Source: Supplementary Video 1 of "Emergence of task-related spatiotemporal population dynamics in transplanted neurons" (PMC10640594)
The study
The authors make a stroke in the primary motor cortex of adult male wild-type mice, remove the damaged tissue, and fill the cavity with dissociated E18 mouse cortical cells in Matrigel. They then follow the grafted neurons for about 3 months with a head-mounted one-photon miniscope, in mice trained on a reach-to-grasp task.

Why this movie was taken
It is the example recording of the graft through a 1 mm x 1 mm prism lens placed in the cavity. Only donor neurons carry the calcium indicator GCaMP6f (Cre driven by Syn1 or CaMKIIα; which one here is not stated); host cells and donor glia and endothelial cells are unlabelled. Single greyscale panel: brighter means more GCaMP6f fluorescence, so higher calcium. The dark background suggests processed data, but this is not stated. 400 frames at 10 Hz, clock 0.10 to 40.00 s; stated field 600 x 800 µm. Weeks after transplantation and the moments of reaching are not marked.

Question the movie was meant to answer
Can calcium activity of transplanted neurons be recorded through the prism lens, and where in the field and when does it occur?

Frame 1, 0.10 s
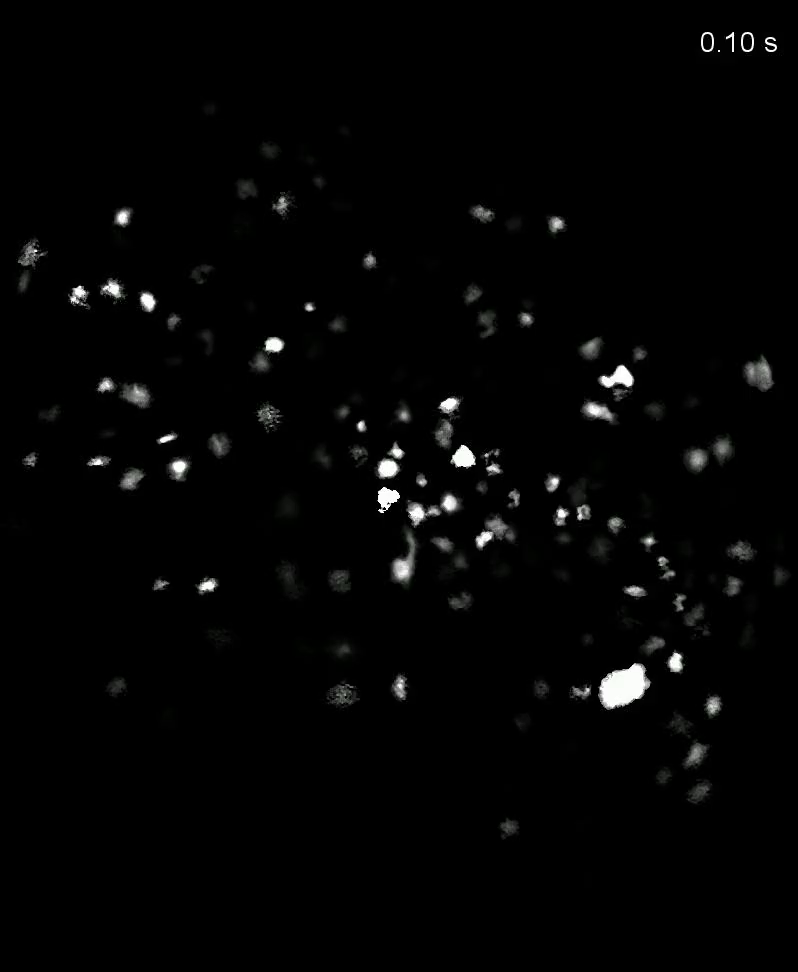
The living part of this system is a graft: embryonic cortical neurons, taken at E18 and transplanted into a cavity where stroke-damaged motor cortex was removed. When a neuron fires, voltage-gated channels admit calcium, which binds the calmodulin part of GCaMP6f and raises its fluorescence. The indicator rises in tens of milliseconds and decays over a few hundred, so 10 Hz imaging follows bursts better than single spikes. Only donor neurons carry it, so the signal comes from the graft, while any host axons driving these cells are invisible. The recording asks whether grafted neurons are active, and whether they fire separately or together.

At the start, roughly a hundred donor neurons are detectable at very different calcium levels. They are scattered, with a dense group mid-field and a looser band running from it toward a very bright, saturated patch. One mid-field cell shows a soma with a short curved process, as expected of a neuron. The saturated patch is about twice as wide as a typical neighbour, some 30 µm against 15 µm, so it is probably clustered cells or blurred light rather than one soma. A single frame cannot separate firing from high resting calcium or stronger expression, and dark areas may hold silent or unlabelled cells, or signal removed by processing.

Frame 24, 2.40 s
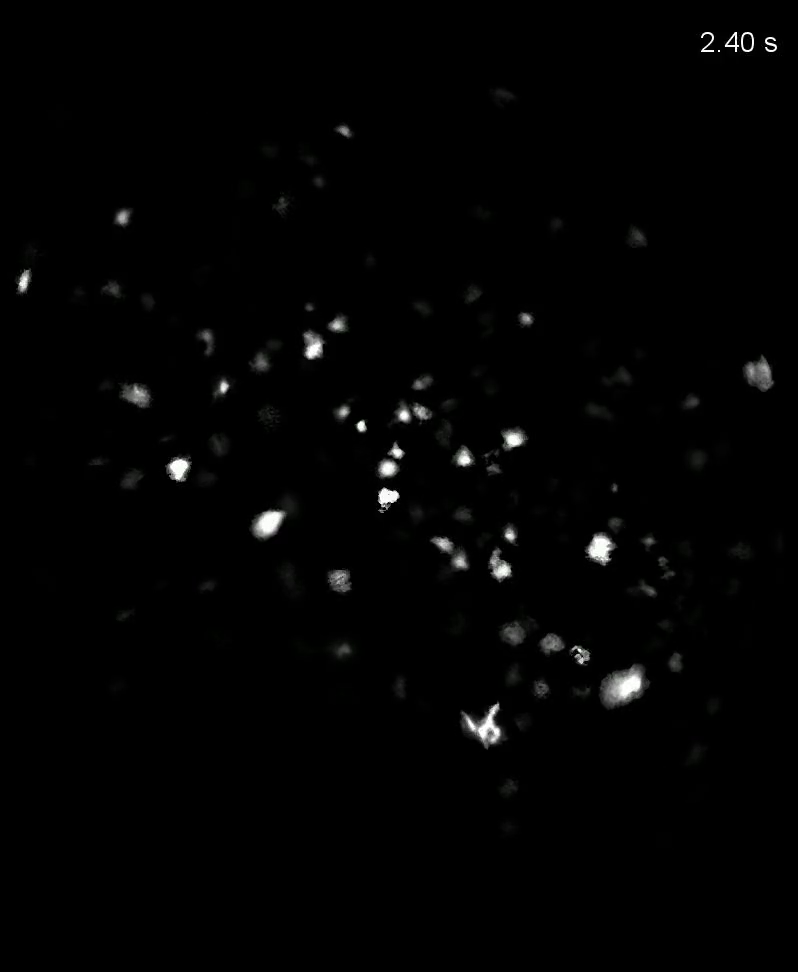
The grafted neurons are firing at different times, so most of the differences seen at the start were activity rather than fixed expression. The neuron with the curved process loses its signal over about a second, as expected when calcium is cleared and GCaMP6f unbinds after a burst. Its soma and process fade together, but every profile here dims as one fixed shape, as in movies rebuilt from one trace per cell (PMC5871355), so that match is not independent evidence about the process. Many cells that began bright fade too, while others in the central group rise at different moments and a few stay high, probably through repeated firing. Neighbours often differ, with no wave or field-wide flash.

A branched profile appears between 2.0 and 2.4 s, probably a soma with proximal dendrites, where spikes spreading back from the soma could admit calcium. The saturated patch slowly dims as one unit, so its signal is at least partly calcium-dependent, though this does not settle whether it is one cell or several. Host input or connections within the graft could drive these events; the movie cannot separate them.

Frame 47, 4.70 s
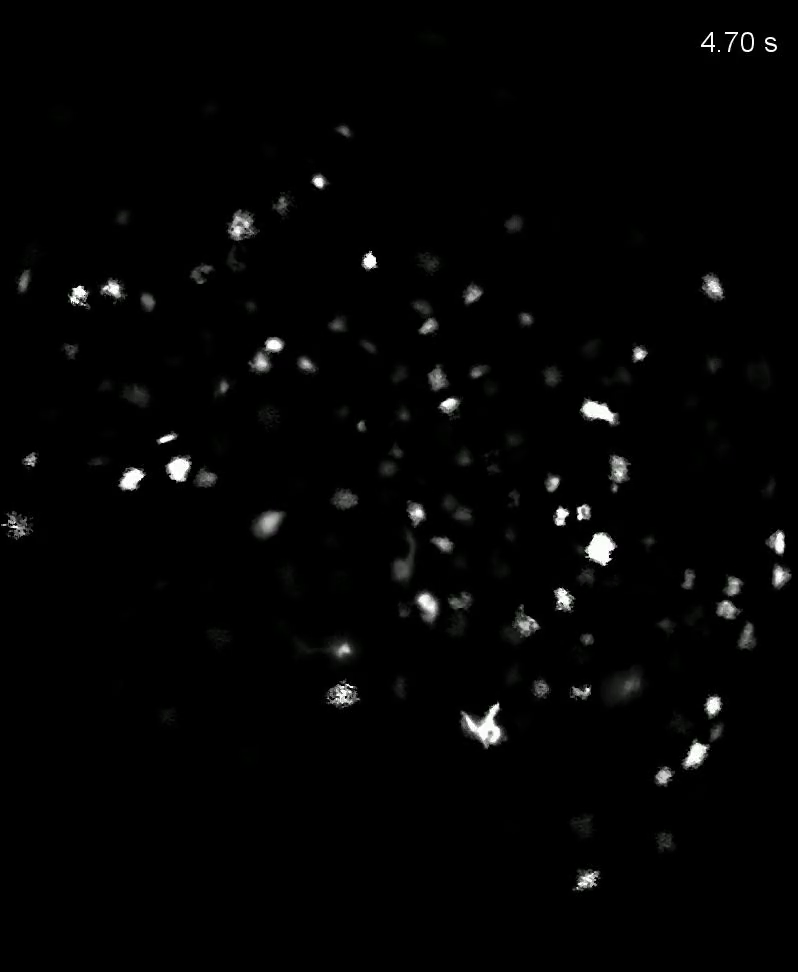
The active set of grafted neurons has largely turned over: much of the central group has decayed, while other donor neurons now fire, many toward the margins of the field. Neurons with little or no signal at 2.4 s were therefore viable and excitable, just quiet. Between 4.3 and 4.7 s several cells along one margin rise almost together, as do a few on the opposite side. Shared host input, graft connections or chance overlap could explain this; it is still not a field-wide event.

Individual neurons also reactivate. One elongated cell flares by 3.2 s, dims, then brightens again by 4.7 s, which suggests separate bursts. The neuron with the curved process returns weakly by 3.5 s, while a neighbour flares by 3.9 s and fades. The branched profile stays bright, probably through repeated firing. The formerly saturated patch is now faint, so most of its signal was calcium-dependent. It falls smoothly with a time constant near 1.4 s, against about 0.4 s for the curved-process neuron, so slow clearance after earlier firing explains its slow fade without any continued spiking.

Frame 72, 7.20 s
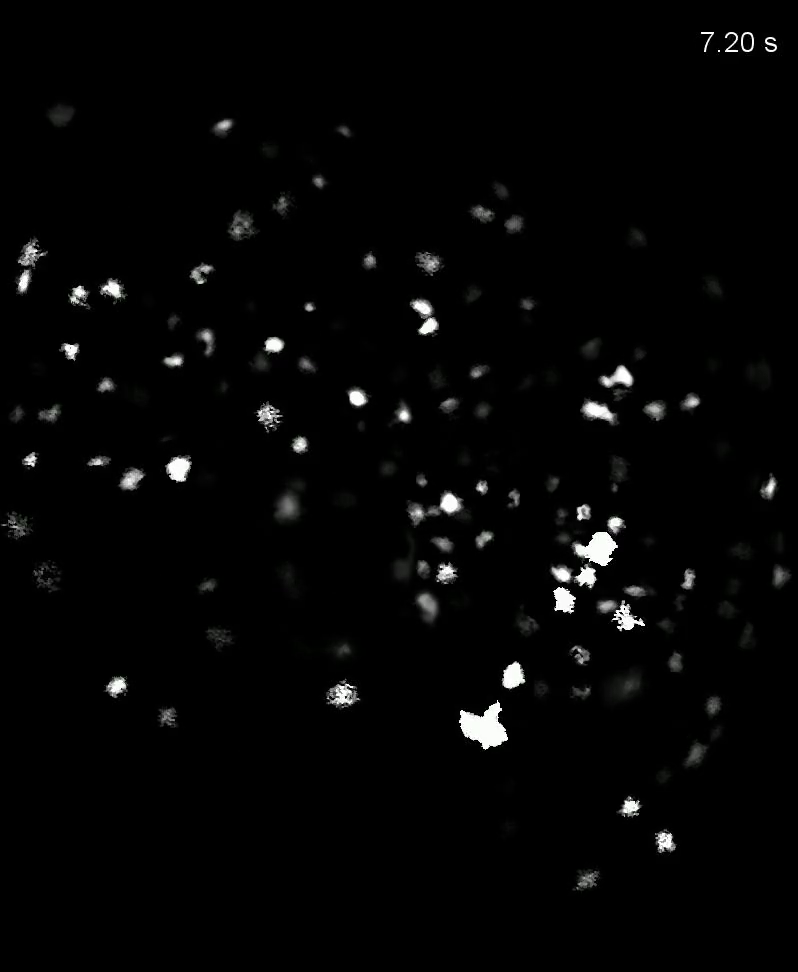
Grafted neurons now show repeated co-activity, both local and widespread. The large cell in the band beside the central group and several neighbours are bright near 5.1 s, fade unevenly by 6.4 s, then brighten together by 7.2 s. Recurrence makes chance overlap less likely and fits shared input or local connections, although light spreading from the brightest cell could exaggerate the overlap. Between 5.8 and 6.2 s, some fifty donor neurons in the central group, band and margins also gain signal, the widest surge so far, though still a minority of the graft.

The branched neuron peaks around 5.1 s, loses nearly all its signal by 6.4 s, then returns strongly at 6.8 to 7.2 s, so it probably paused firing while calcium was cleared and then burst again. A few adjoining mid-field cells rise from 5.5 s and are brightest around 5.9 to 6.4 s, during that pause. The margin cells that rose together earlier mostly dim, while other donor neurons stay bright. The graft is therefore active in partly overlapping groups, not as one synchronous population.

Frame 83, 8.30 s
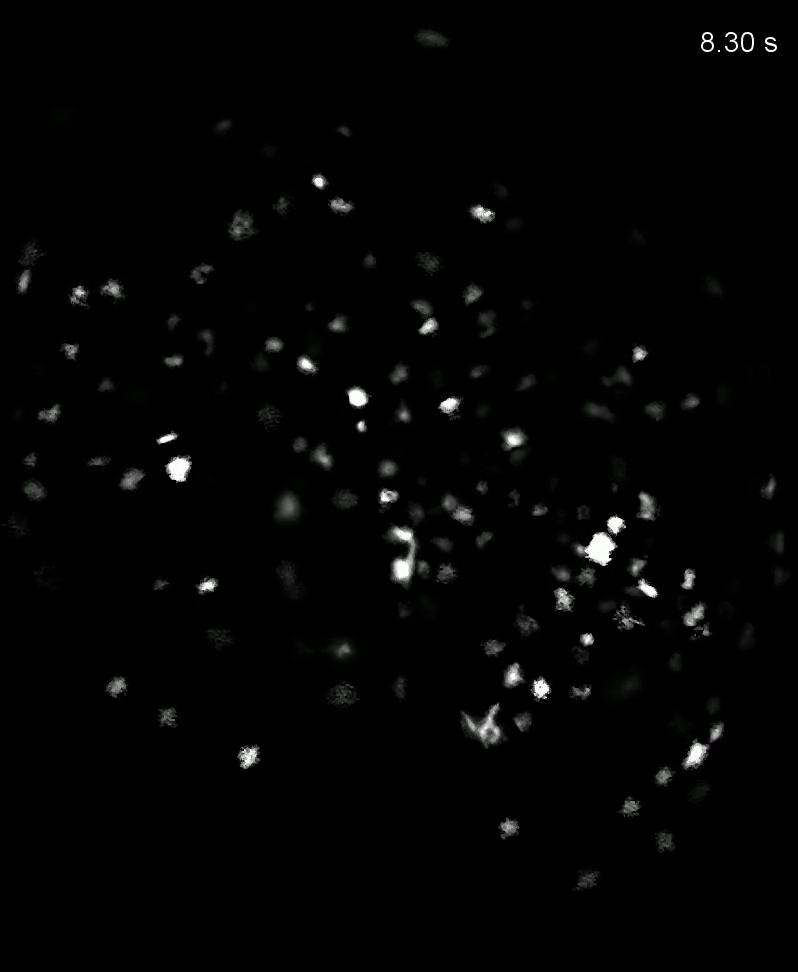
The grafted neurons keep handing activity from one small set to another, each showing the fast rise and slower fall expected of GCaMP6f. The branched neuron stays saturated until about 7.7 s, then decays by 8.3 s to reveal a soma with a darker centre and diverging processes. This supports a single neuron with proximal dendrites, and the dark centre fits an indicator largely excluded from the nucleus.

The neuron with the curved process fires again: its soma and process brighten abruptly between 7.9 and 8.1 s. A patch at the far end of the process lights slightly earlier, by 7.9 s, so it may be an overlapping neighbour rather than part of the same cell.

In the band, the large cell stays saturated while several neighbours fade, so spread light alone cannot explain their earlier co-activity. One adjoining cell dims, then rebrightens by 8.1 s. Several margin neurons also rise from about 7.6 s; whether host or graft input recruits them remains unknown.

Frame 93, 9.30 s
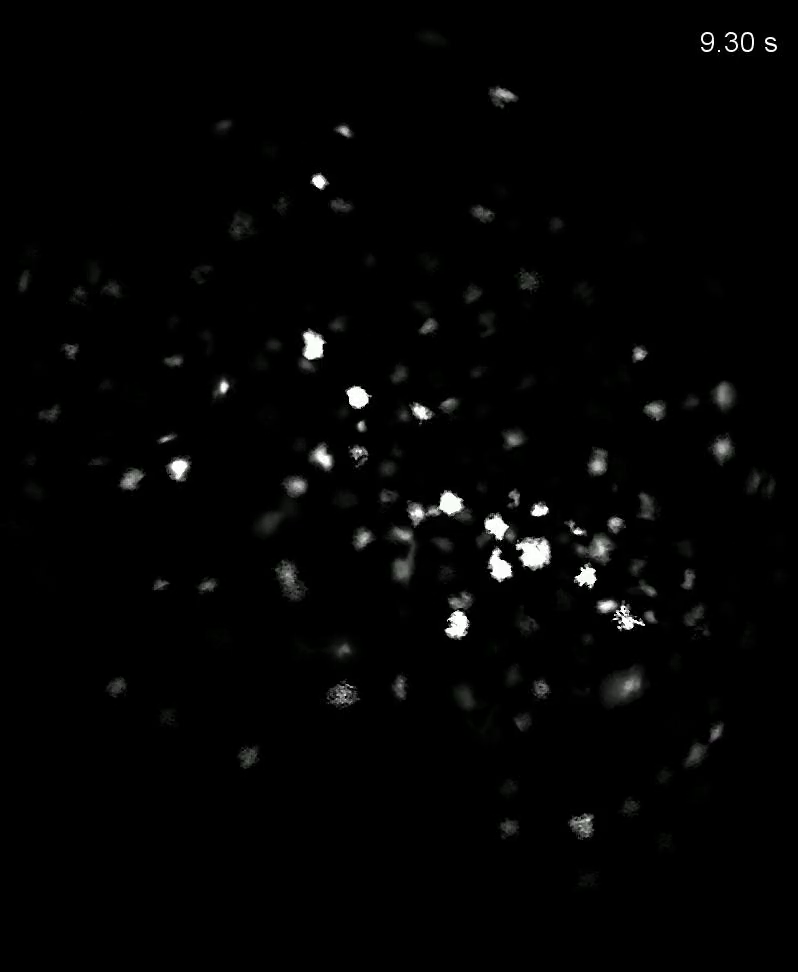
A compact set of grafted neurons between the mid-field group and the band is recruited nearly together. Two neighbours beside the curved-process neuron rise by 8.5 to 8.6 s, and one cell closer to the band follows by 9.1 s. About five more cells nearby then surge to or near saturation by 9.3 s. Such near-simultaneous onset in separate somata suggests a shared excitatory drive, from host axons or graft synapses, although with this many active cells a cluster of this size could also arise by chance. The staggered start hints at spread toward the band, but a few cells are too few to establish it, and a distant neuron also surges by 9.3 s.

The large band cell decays from about 8.6 s and is dim when this set peaks, so local groups change membership rather than firing as fixed units. The branched neuron fades almost completely, probably as firing stops and calcium is cleared. The curved-process neuron fades by 8.8 s, jumps back almost to its earlier peak at 8.9 s, then falls again by 9.3 s, a second strong burst less than a second after the first.

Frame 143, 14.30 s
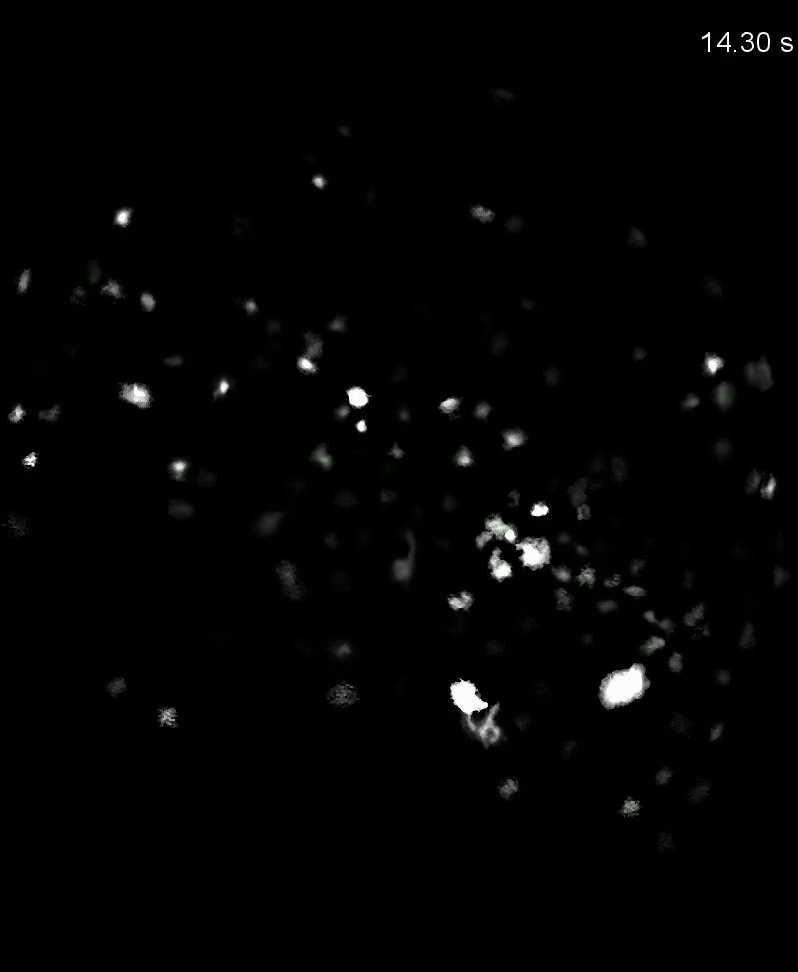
The jointly recruited neurons break apart rather than repeating as a fixed ensemble. The largest stays saturated to 10.1 s but is nearly dark by 11.0 s. Two immediate neighbours become strongly active again by 12.1 s while it recovers only partly; it saturates again only at 13.6 s, after one of them has dimmed, and is fading by 14.3 s. These cells therefore probably share some inputs but have separate firing histories.

The wide patch at the band's far end, probably the one saturated at the start, is almost dark at 11.8 s and saturated from 12.6 s onward. Its renewed signal supports strong bursting, by one neuron or by a tightly co-active cluster. The branched neuron reappears by 11.0 s, fires again near 11.9 s and weakens by 12.6 s. The cell abutting it reaches saturation by 14.0 s; it was dark while the branched neuron saturated at 7.2 s, so it did not contribute to that earlier signal.

The curved-process neuron fires strong bursts near 10.2 and 11.1 to 11.3 s, then a weaker one at 14.3 s. By contrast, one mid-field neuron that was nearly dark before 6.7 s stays bright at every moment, with repeated fresh rises, so it is probably firing persistently rather than showing a high baseline.

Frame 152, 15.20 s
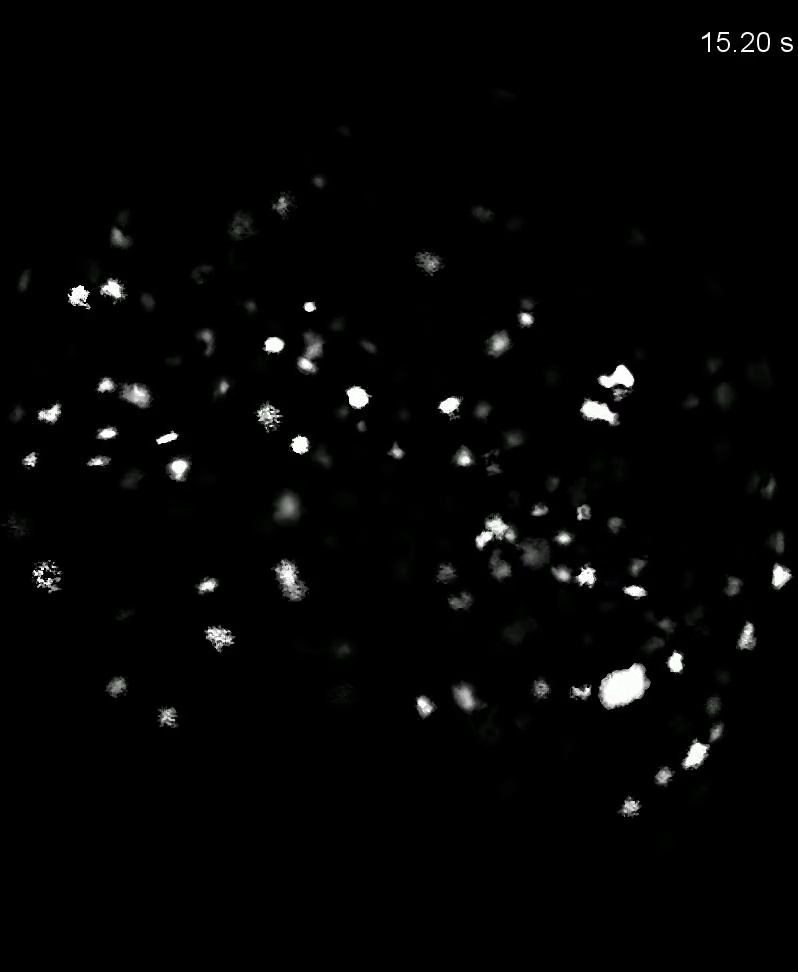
The graft now shows its broadest recruitment so far: donor neurons hundreds of micrometres apart begin firing within about half a second. A margin cell near the band rises by 14.6 s and one on the opposite side by 14.7 s. By 14.9 s many more are bright on both sides, including two neighbouring profiles that go from dark to saturated within 0.2 s, and others join by 15.1 s. Shared drive, perhaps host axons or recurrent graft connections, fits better than chance. Axons could cross this field in milliseconds, so 10 Hz imaging cannot identify the source. A link to reaching is untestable here.

Recruitment is still selective. The largest cell of the earlier joint set fades after 14.7 s, the curved-process and branched neurons go almost dark, and the cell abutting the latter decays over the interval. These simultaneous falls argue against a general brightness change. The wide patch stays saturated at its core, but its unsaturated rim brightens at 14.7 and again at 15.2 s, so it probably joins the recruitment.

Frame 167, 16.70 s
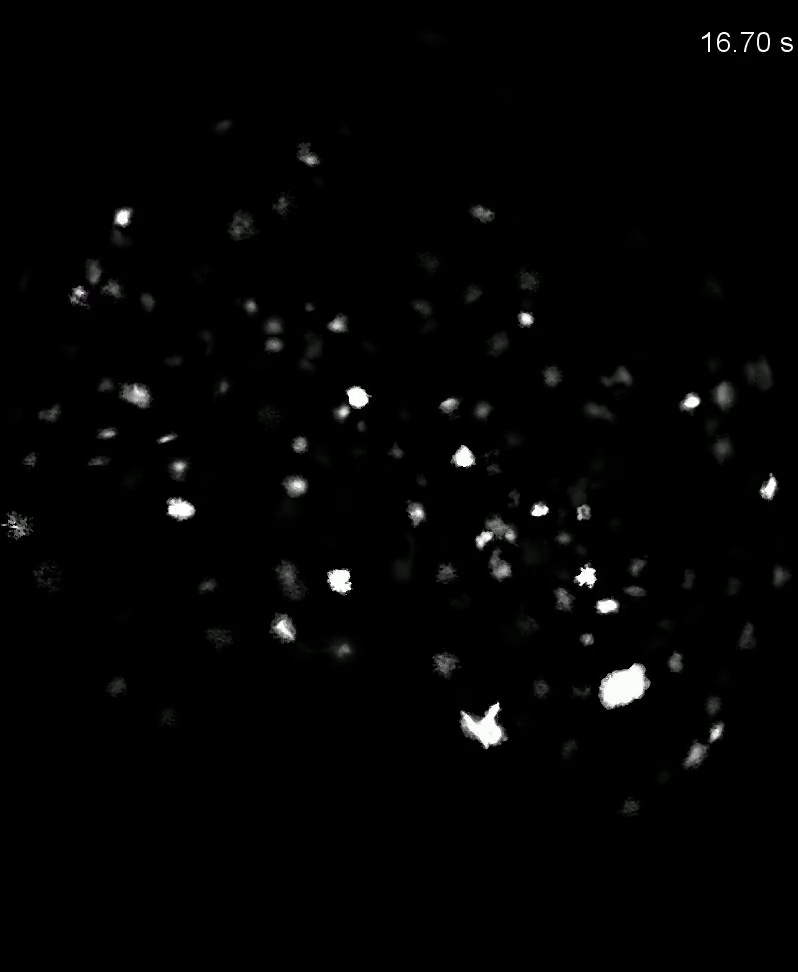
The broad recruitment burns out over about a second, then a second, smaller set of firing events recruits largely different grafted neurons. Many margin cells lit at 15.2 s, including the two neighbouring saturated profiles, fade progressively to 16.5 s, as expected when firing stops and calcium is cleared. A local central group instead peaks around 15.5 to 15.9 s, and one neuron nearby stays saturated from 15.5 s, so the decline is not graft-wide.

Between 16.5 and 16.7 s several separated neurons jump from little or no signal to strong activity. The branched neuron goes from dark to saturated while its abutting neighbour has already faded. Shared drive may explain this, though coincidences of this size also occur by chance in such an active population. The curved-process neuron returns only faintly.

Another donor neuron brightens by 15.7 s together with a thin, faint process, probably a neurite. At 16.7 s a forked profile just beyond the end of that neurite flashes from dark to near saturation, while the thin-neurite soma keeps fading. This independent firing suggests that the fork belongs to another cell. The wide patch stays saturated.

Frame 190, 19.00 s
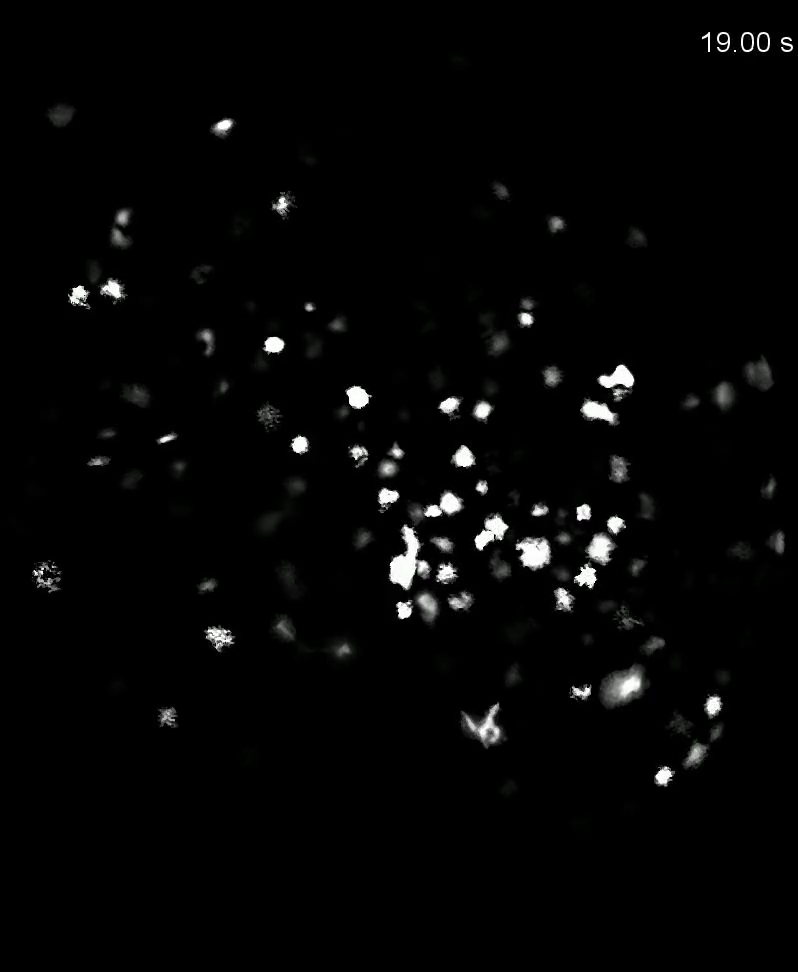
The central group of grafted neurons is recruited in the densest local burst so far, as part of a graft-wide surge about as strong as that at 15 s. The onset runs through the band first: the large band cell fires at 18.5 s, the branched neuron at 18.6 s and band neighbours by 18.8 s. Most of the central group then ignites at 18.9 to 19.0 s, with scattered cells at both margins. The curved-process neuron, dark at 18.6 s, returns with its largest signal so far. This fits strong convergent excitation, perhaps from host axons amplified by graft synapses; the band-first order allows relay between grafted cells but also fits later input to the centre.

A smaller set was active before this. By 17.1 s a large cell beside the curved-process neuron and several others surge, then fade unevenly. The branched neuron and the large band cell both decay and both reactivate by 18.6 s, so they may share a drive.

Recruitment stays selective: as the central group peaks, the branched neuron is already decaying, that large neighbour has dimmed, and some margin cells fade. The wide patch also loses its saturation, falling smoothly as expected once its firing pauses.

